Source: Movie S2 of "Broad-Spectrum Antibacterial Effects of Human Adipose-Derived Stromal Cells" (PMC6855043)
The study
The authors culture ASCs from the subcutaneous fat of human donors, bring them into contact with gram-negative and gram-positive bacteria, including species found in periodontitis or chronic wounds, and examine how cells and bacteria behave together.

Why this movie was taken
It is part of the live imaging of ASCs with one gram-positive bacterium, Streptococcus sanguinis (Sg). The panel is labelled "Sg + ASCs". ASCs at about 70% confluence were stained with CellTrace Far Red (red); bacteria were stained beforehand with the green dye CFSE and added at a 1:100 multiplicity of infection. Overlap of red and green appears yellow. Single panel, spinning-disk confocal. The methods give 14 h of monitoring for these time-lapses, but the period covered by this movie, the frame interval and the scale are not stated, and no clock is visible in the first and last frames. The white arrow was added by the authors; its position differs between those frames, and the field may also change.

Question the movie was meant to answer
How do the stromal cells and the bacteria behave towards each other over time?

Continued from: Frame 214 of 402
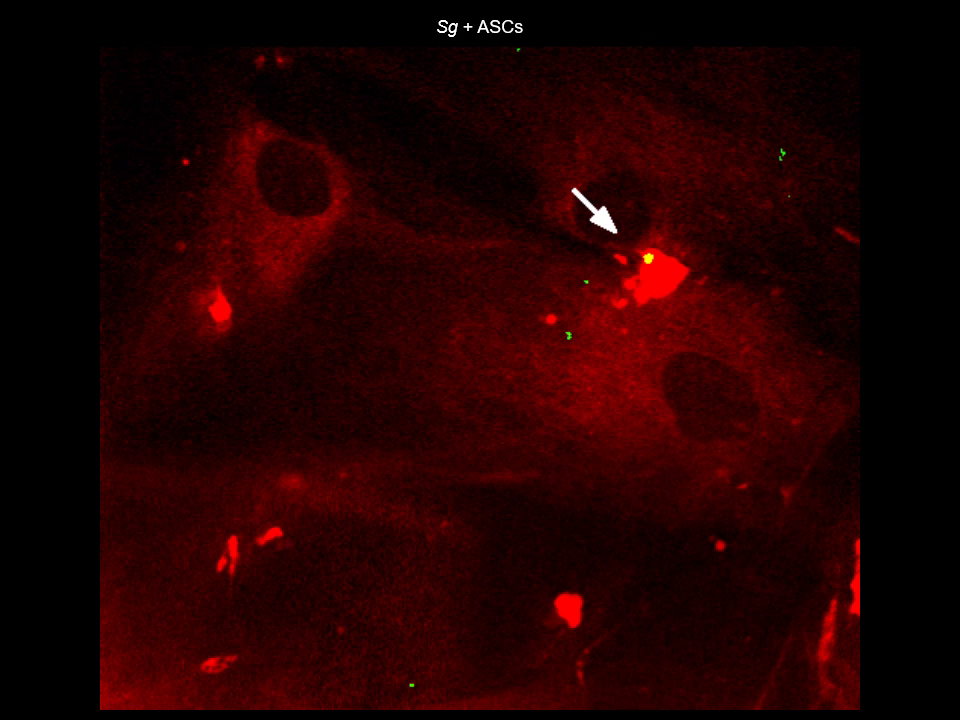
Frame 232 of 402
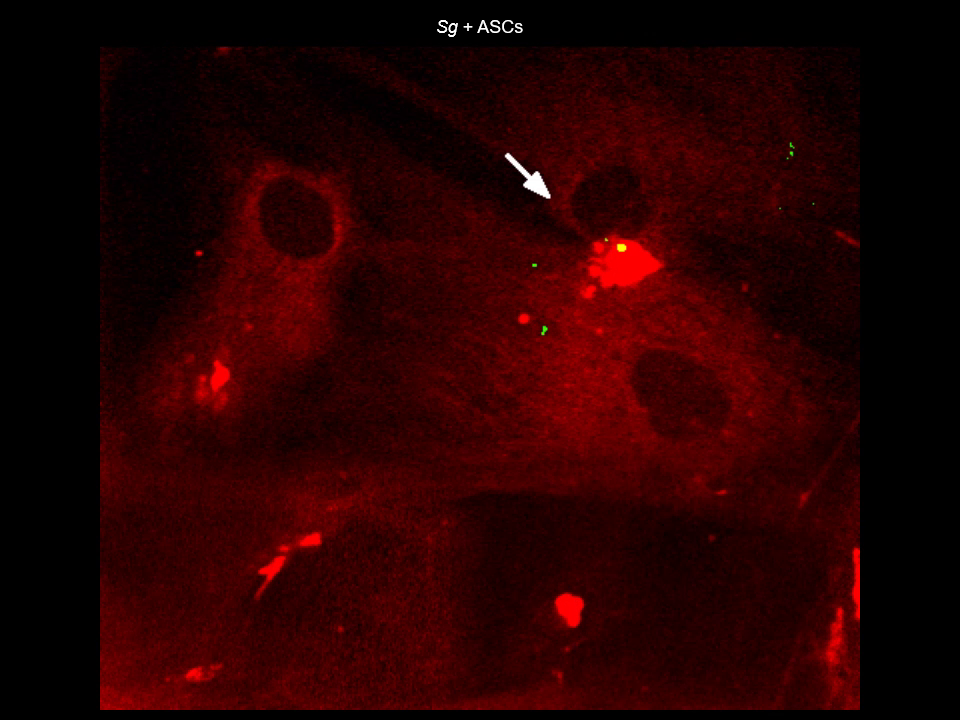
The arrowed streptococcus is still being carried: it shifts together with the CellTrace-rich mass, its mixed signal still near the nuclear side, while the mass regains lobes on its leading edge. A second tiny mixed speck becomes visible just ahead and moves with it, perhaps another bacterium in a nearby vesicle or simply one entering focus. The dim nucleus I assigned to the mass now makes little net progress, whereas the mass moves much like the right-hand nucleus. My assignment is therefore less certain; the mass may lie in or on the right-hand cell where the two overlap.

One of the right-hand cell's CFSE specks outpaces its companion and the nucleus, so those two are not in a single compartment; vesicle transport or surface movement could explain it.

The large upper cell continues its turn. Its nucleus follows the cytoplasmic tongue, and the CellTrace-rich body moves ahead of it while opening into dimmer lobes, strengthening the case that it belongs to this cell. Bacteria near the bottom come and go without visible capture.

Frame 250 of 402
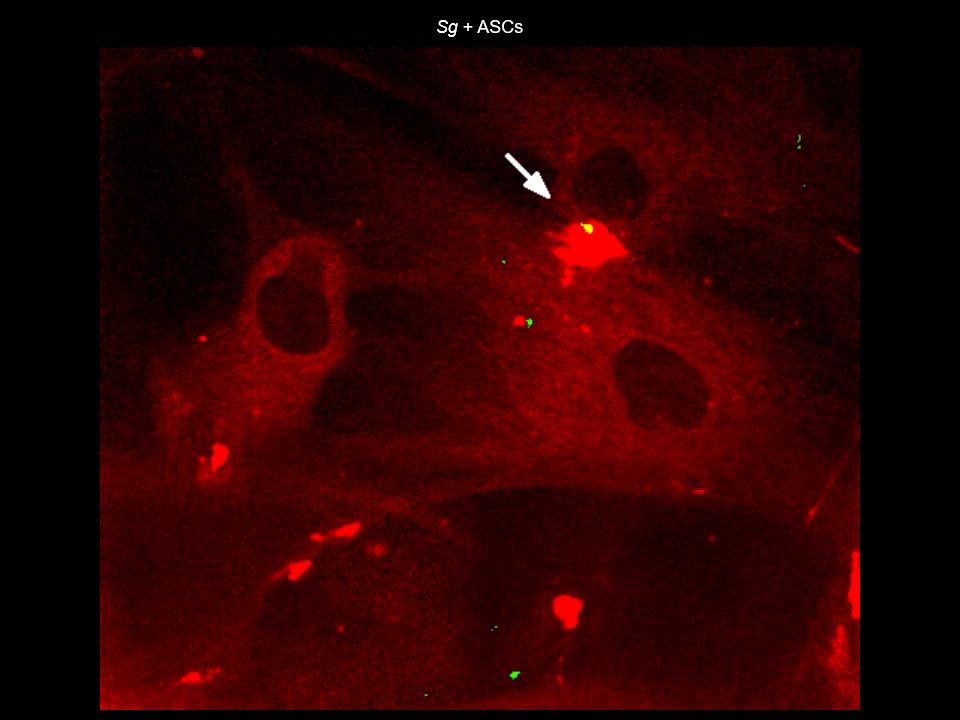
The large upper cell is now translocating quickly along its new direction. Its nucleus and the CellTrace-rich body ahead advance almost equal distances, and the cytoplasm behind thins into a drawn-out tail while the flank facing the right-hand cell pulls inward. This supports assigning the body to this cell. By the end, CellTrace-filled cytoplasm indents the nucleus from behind, probably because actomyosin pressure at the rear squeezes it forward.

The arrowed streptococcus and CellTrace-rich mass make nearly identical moves, so the bacterium remains firmly held. The smaller mixed speck seems to close on it, forming an uneven signal. The mass outpaces both nearby nuclei, so its owner stays uncertain and movement within a cell is possible.

In the right-hand cell, one CFSE speck keeps pace with the nucleus and comes to touch the slower CellTrace droplet without clear overlap, while the other again runs ahead. The droplet's lag weakens my idea that it simply travels with the nucleus.

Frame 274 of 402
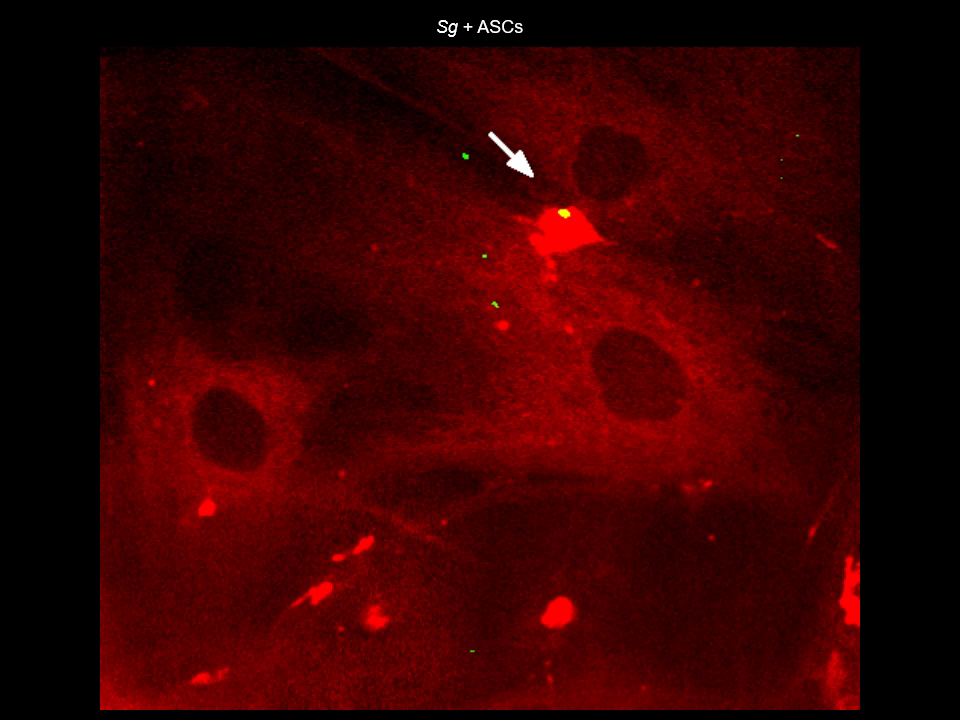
The large upper cell releases its rear and closes up into a compact body. Its tail first narrows to a thread, then disappears as the nucleus surges forward; afterwards the nucleus slows and swings toward the left edge. The nuclear indentation smooths out early, so the squeeze from behind was brief. The CellTrace-rich body ahead advances less and loses its side lobes, letting the nucleus catch up. Sudden loss of rear adhesion, releasing stored tension, would explain this fast-then-slow advance.

The arrowed streptococcus stays in register with its CellTrace-rich mass, its mixed signal now compact and still bright. Both move much like the right-hand nucleus, whereas the upper nucleus heads elsewhere, favouring the right-hand cell as owner.

In that cell, the CFSE speck touching the droplet passes and separates from it, so contact did not lead to lasting association. The other speck now keeps pace with the nucleus. The bottom clump vanishes without visible capture.

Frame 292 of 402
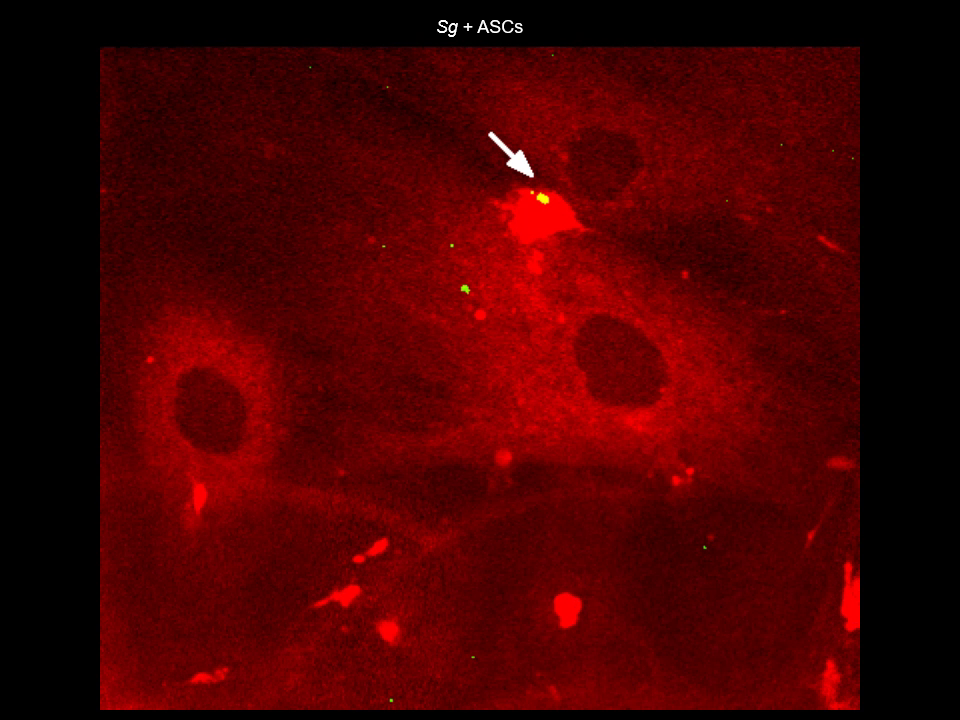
The right-hand stromal cell is advancing and appears to carry the arrowed streptococcus as cargo. Its nucleus, the CellTrace-rich mass and the bacterium all move by similar amounts in the same direction, while the dim nucleus next to the mass barely shifts, which strengthens the case that the right-hand cell is the owner. A small mixed speck reappears at the mass's leading edge, so its earlier merging with the arrowed bacterium was temporary or a matter of focus. The arrowed CFSE signal stays bright, giving no sign of breakdown, but surface attachment is still possible.

The CellTrace droplet now keeps pace with this nucleus, while both CFSE specks run somewhat ahead, fitting active transport or surface movement on top of the cell's own migration. A free streptococcal clump ahead of the mass disappears without visible capture.

The large cell near the left edge has turned back: its compact nucleus moves away from the CellTrace-rich body it had been following. That body stretches and lags, perhaps still gripping the substrate as cell polarity changes.

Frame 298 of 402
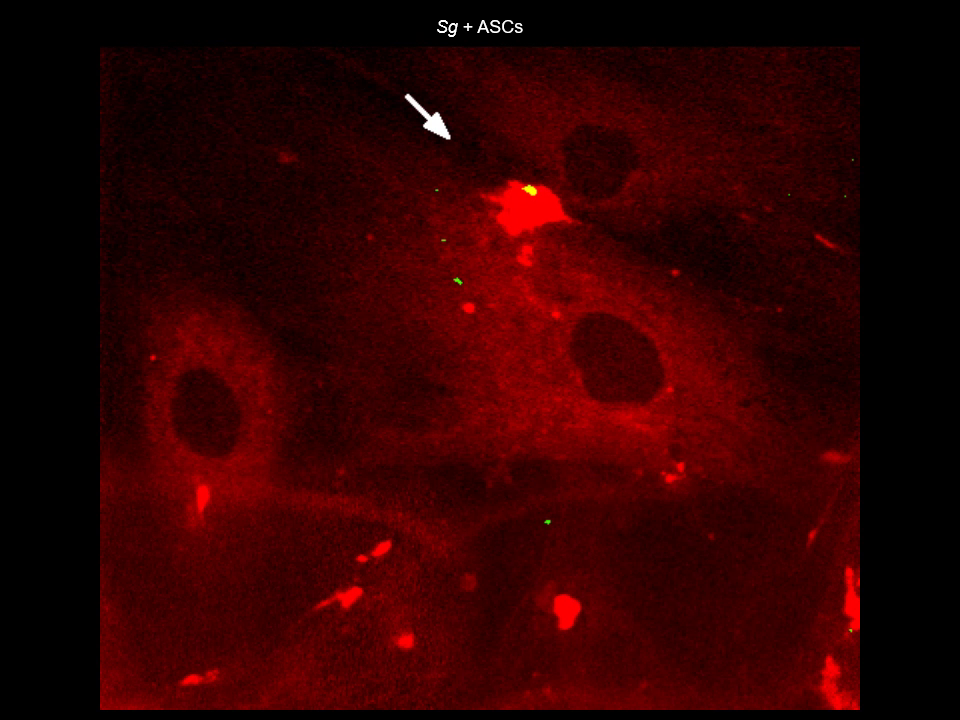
The right-hand stromal cell's cargo now runs ahead of its nucleus, with the arrowed streptococcus still aboard. The bacterium, its CellTrace-rich mass, the lobe beneath and the separate droplet all make nearly the same move, while the right-hand nucleus and the dim one beside the mass advance much less. Such a shared shift suggests that forward cytoplasm or cortex is flowing or being pulled forward while the nucleus lags, rather than one vesicle being transported alone. It also corrects my last note: the droplet follows this cargo, not the nucleus.

Both CFSE specks move forward too, but along slightly different paths, so they are probably held separately. The small mixed speck is no longer distinct from the arrowed bacterium, whose signal stays bright; merging or focus could explain that, and neither proves uptake.

The left cell's nucleus barely moves, so its retreat has paused. Near the bottom, one free streptococcus disappears and another appears elsewhere, consistent with drift.

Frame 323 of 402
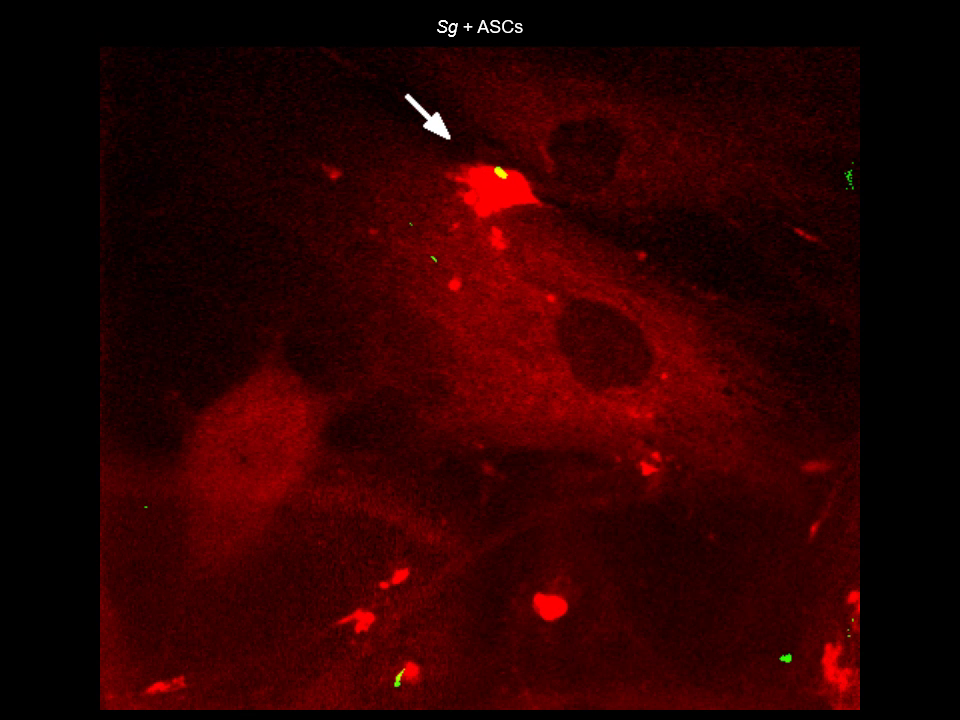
The cell at the left abruptly rounds up. It holds its broad form and clear oval nucleus for most of the interval, then contracts into a compact, cornered body while the nuclear void shrinks and fills with CellTrace signal. Mitotic entry could do this, since nuclear-envelope breakdown admits labelled cytoplasmic protein. However, no chromosome plate is visible, and its CellTrace-rich body also vanishes, so contraction that moves both out of the optical plane fits too. Neighbouring nuclei stay visible, arguing against a general focus change.

The arrowed streptococcus remains bright and moves with its CellTrace-rich mass and the lobe below, again ahead of both nearby nuclei. The droplet now takes a different course, so my link between it and this cargo was too firm. The two leading CFSE specks keep advancing but dim, with focus as likely as degradation.

Near the bottom, a newly arrived chain overlaps a CellTrace-rich particle and changes orientation against it, suggesting a loose tether rather than uptake. Fine CFSE puncta accumulate at the right edge, probably more arriving streptococci or fragments.

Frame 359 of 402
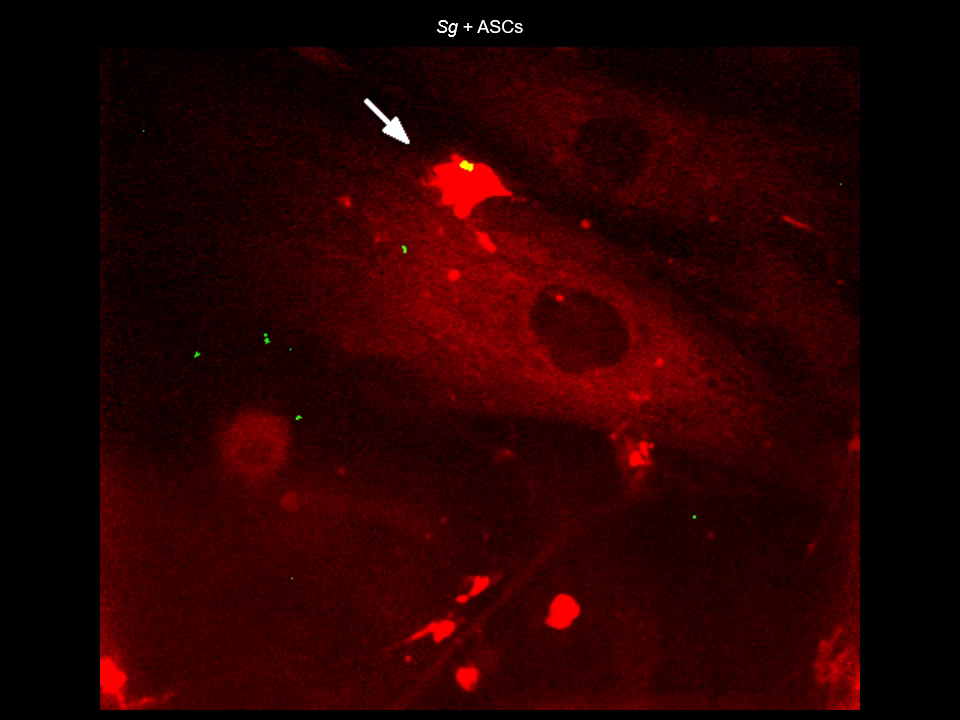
The left stromal cell has rounded up completely: it loses its corners and thin tethers and becomes a sphere with a slightly darker centre and no clear nuclear void, then holds that form over several images, as a cell in mitosis would. At the end the disc changes in one step: its diameter drops by about a fifth, which would mean roughly half the volume for a sphere, its centre shifts, and a small CellTrace-rich body appears beside it on the opposite side. Division with only one daughter in focus would fit; a stressed, detaching cell cut at another level would also shrink, and no furrow or chromosome plate is visible.

The right-hand cell keeps advancing with the arrowed streptococcus. Bacterium and CellTrace-rich mass move the same way as its nucleus, while the dim nucleus beside them ends up shifting the opposite way, strong support for the right-hand cell as owner. Its nucleus also slides across a nearly stationary CellTrace vesicle, so organelles are not moving as one block.

One leading CFSE speck disappears, but the other brightens again, making focus a better explanation than degradation for its earlier dimming. The chain at the bottom particle leaves, and a later clump there is also lost. Loose streptococci appear near the rounded cell without visible capture.

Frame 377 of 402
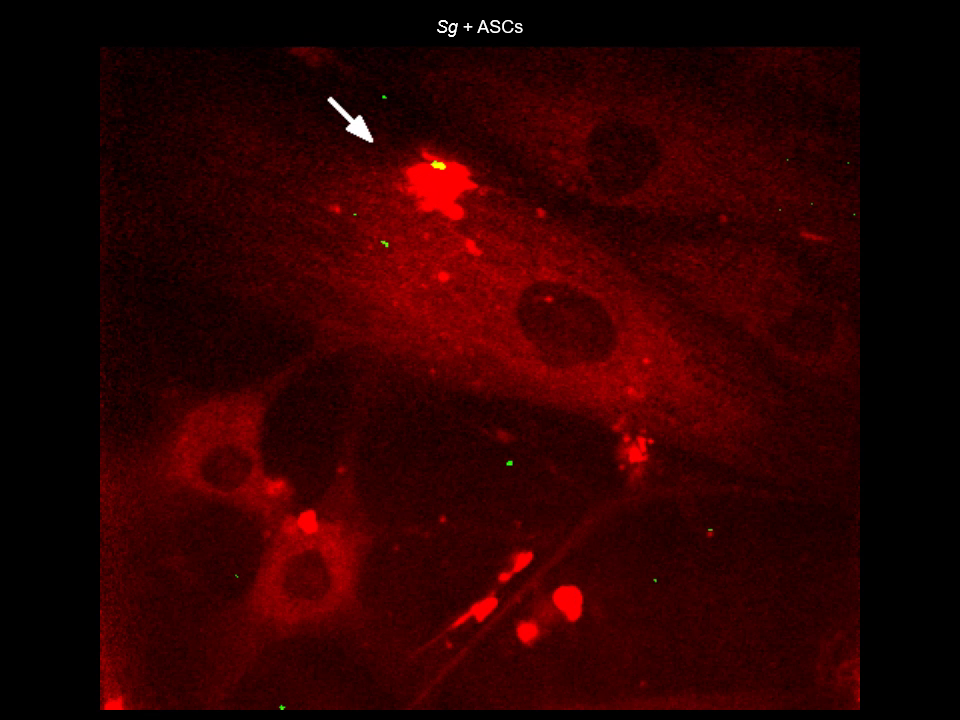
The left cell has divided, as far as can be judged: where one sphere stood, two similar cells sit side by side, flattening and respreading together. The second appears abruptly as a blurred mound carrying a CellTrace-rich body, on the side where that body had just come into view, and then shows a nuclear void; both voids enlarge as the cells widen, as expected when nuclear envelopes reform, exclude labelled cytoplasm and nuclei expand. A CellTrace-filled neck links the cells, possibly the remains of a cytokinetic bridge, and one extends a thin process toward the right-hand cell. A stressed cell detaching now looks unlikely, although furrowing was not seen. One bright body is visible at first; by the end a second, dimmer one lies at the other cell's end of the neck, so both daughters may have received dye-rich vesicles.

The right-hand cell still advances with its arrowed streptococcus, whose bright mixed signal keeps its place on the CellTrace-rich mass as that mass compacts and outpaces the nucleus. The dim nucleus again moves the opposite way. A free streptococcal clump near the daughters appears, then leaves without visible capture.

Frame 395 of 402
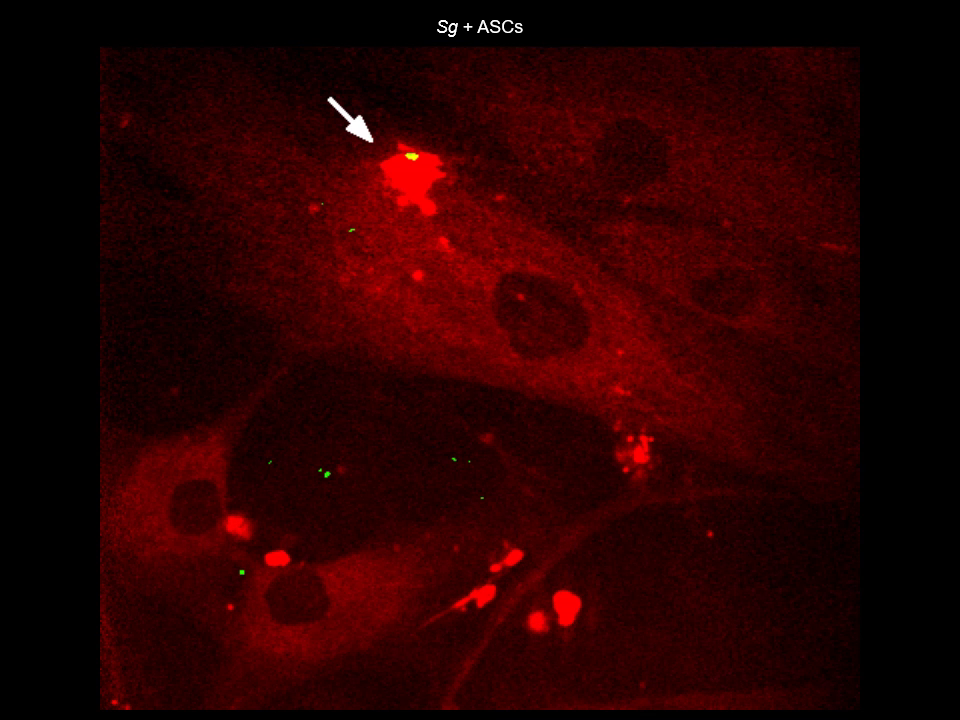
The two putative daughters are separating and regaining a crawling shape, which strengthens the mitotic reading. The CellTrace-filled neck between them thins and is no longer visible, as expected if the last cytoplasmic bridge is severed, although it may only have left focus. The left cell moves away toward the edge, while the lower one elongates toward the opposite side and its nucleus widens, probably still expanding after division. Their two CellTrace-rich bodies stay at the facing ends and become similarly bright, supporting inheritance by both. A streptococcus persists in the gap between them without overlapping either.

The right-hand cell still carries the arrowed streptococcus: bacterium, CellTrace-rich mass and nucleus now advance by nearly equal amounts, and the bright mixed signal keeps its place. The leading CFSE speck that had been lost is faintly visible again ahead of its companion; both move forward and stay dim, which fits changing focus. By contrast, streptococci overlap the lower CellTrace particles only briefly, and a larger clump passes near the mass without visible capture. Bacteria therefore meet this material often, but lasting retention is rare, and uptake remains likely rather than proven.

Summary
Adipose stromal cells crawl by pulling their bodies and nuclei forward and then releasing their rears. Streptococci cannot swim, so they meet the cells by drift, settling or cell movement. The 402 frames hold 66 distinct images, so times are frame numbers; the real interval is not stated.

Stromal cells migrated throughout: the upper cell advanced from about frame 62, was turning by 195, had lost its tail by 274 and rounded up between 317 and 341. Two similar cells occupied that place by 365 and were separating by 395, probably after mitosis.

One CFSE-labelled streptococcus was drawn toward a CellTrace-rich structure and met its edge by 68 to 74. Between 80 and 86 that structure extended past it as a pseudopod-like tip, reaching furthest at about 117 to 123 and then shortening. The bacterium stayed with the resulting mass to frame 395, finally carried ahead of the right-hand cell's nucleus, and remained bright. Two fainter CFSE specks travelled with this cell, one followed from 98 to 395. Most other bacteria held their place for a while or came and went. CFSE-labelled area fell to about a quarter by frames 201 to 298, then partly recovered as chains drifted in.

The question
The movie answers partly. Stromal cells keep migrating among the bacteria, and at least one appears to reach around a streptococcus and retain it: separate at frame 1, surrounded by CellTrace signal at 86, and still carried at 214, 292 and 395. The authors' legend calls this pseudopod formation. Co-movement while fixed bacteria stay put (44, 159) rules out field drift and makes uptake likely. However, one image plane cannot separate an internalised bacterium from one stuck to or folded under the surface. Most encounters were brief (74, 183, 395), so retention looks rare here; weak uptake was also reported for dental stem cells and oral bacteria (PMC4219685). In the companion movie, CFSE area rises about threefold without stromal cells but falls about sevenfold with them, so the cells' presence goes with fewer visible bacteria; uptake, killing and loss from focus are not distinguished. Persistent CFSE gives no evidence of degradation, nor does it prove survival. Directed seeking by either partner is not shown, and without a bacteria-free control, effects on cell behaviour cannot be judged.

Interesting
First, the CellTrace-rich tip passes the streptococcus within one image step (80 to 86), extends to about 0.6 of a nuclear diameter beyond it by 117 to 123, then shortens with the bacterium retained. This may be phagocytosis by a non-professional phagocyte, with dye-rich endosomes feeding the cup, as late endosomes and lysosomes do in epithelial-derived cells (PMC10356898). Association is nearly certain, engulfment likely, the compartment a guess. Z-stacks, outside-only antibody staining, LAMP1 and actin labels and antibiotic-protection plating would test this.

Second, a stromal cell apparently divides among the bacteria: it rounds by 341, its disc shrinks to about half the volume at 359, and two cells respread from 365, both with CellTrace-rich bodies by 377. I am fairly confident of division, although no chromosomes or furrow were seen. A live DNA dye and counts against uninfected cultures would test whether proliferation is unaffected.

Third, from 214 to 395 the mass and its bacterium travel about 3.5 nuclear diameters while the right-hand nucleus travels about 2.4. The mass therefore ends well ahead of the nucleus, not beside it, and cargo may be transported or carried by cortical flow; confidence is moderate. Tracking with microtubule or myosin inhibitors would separate these.

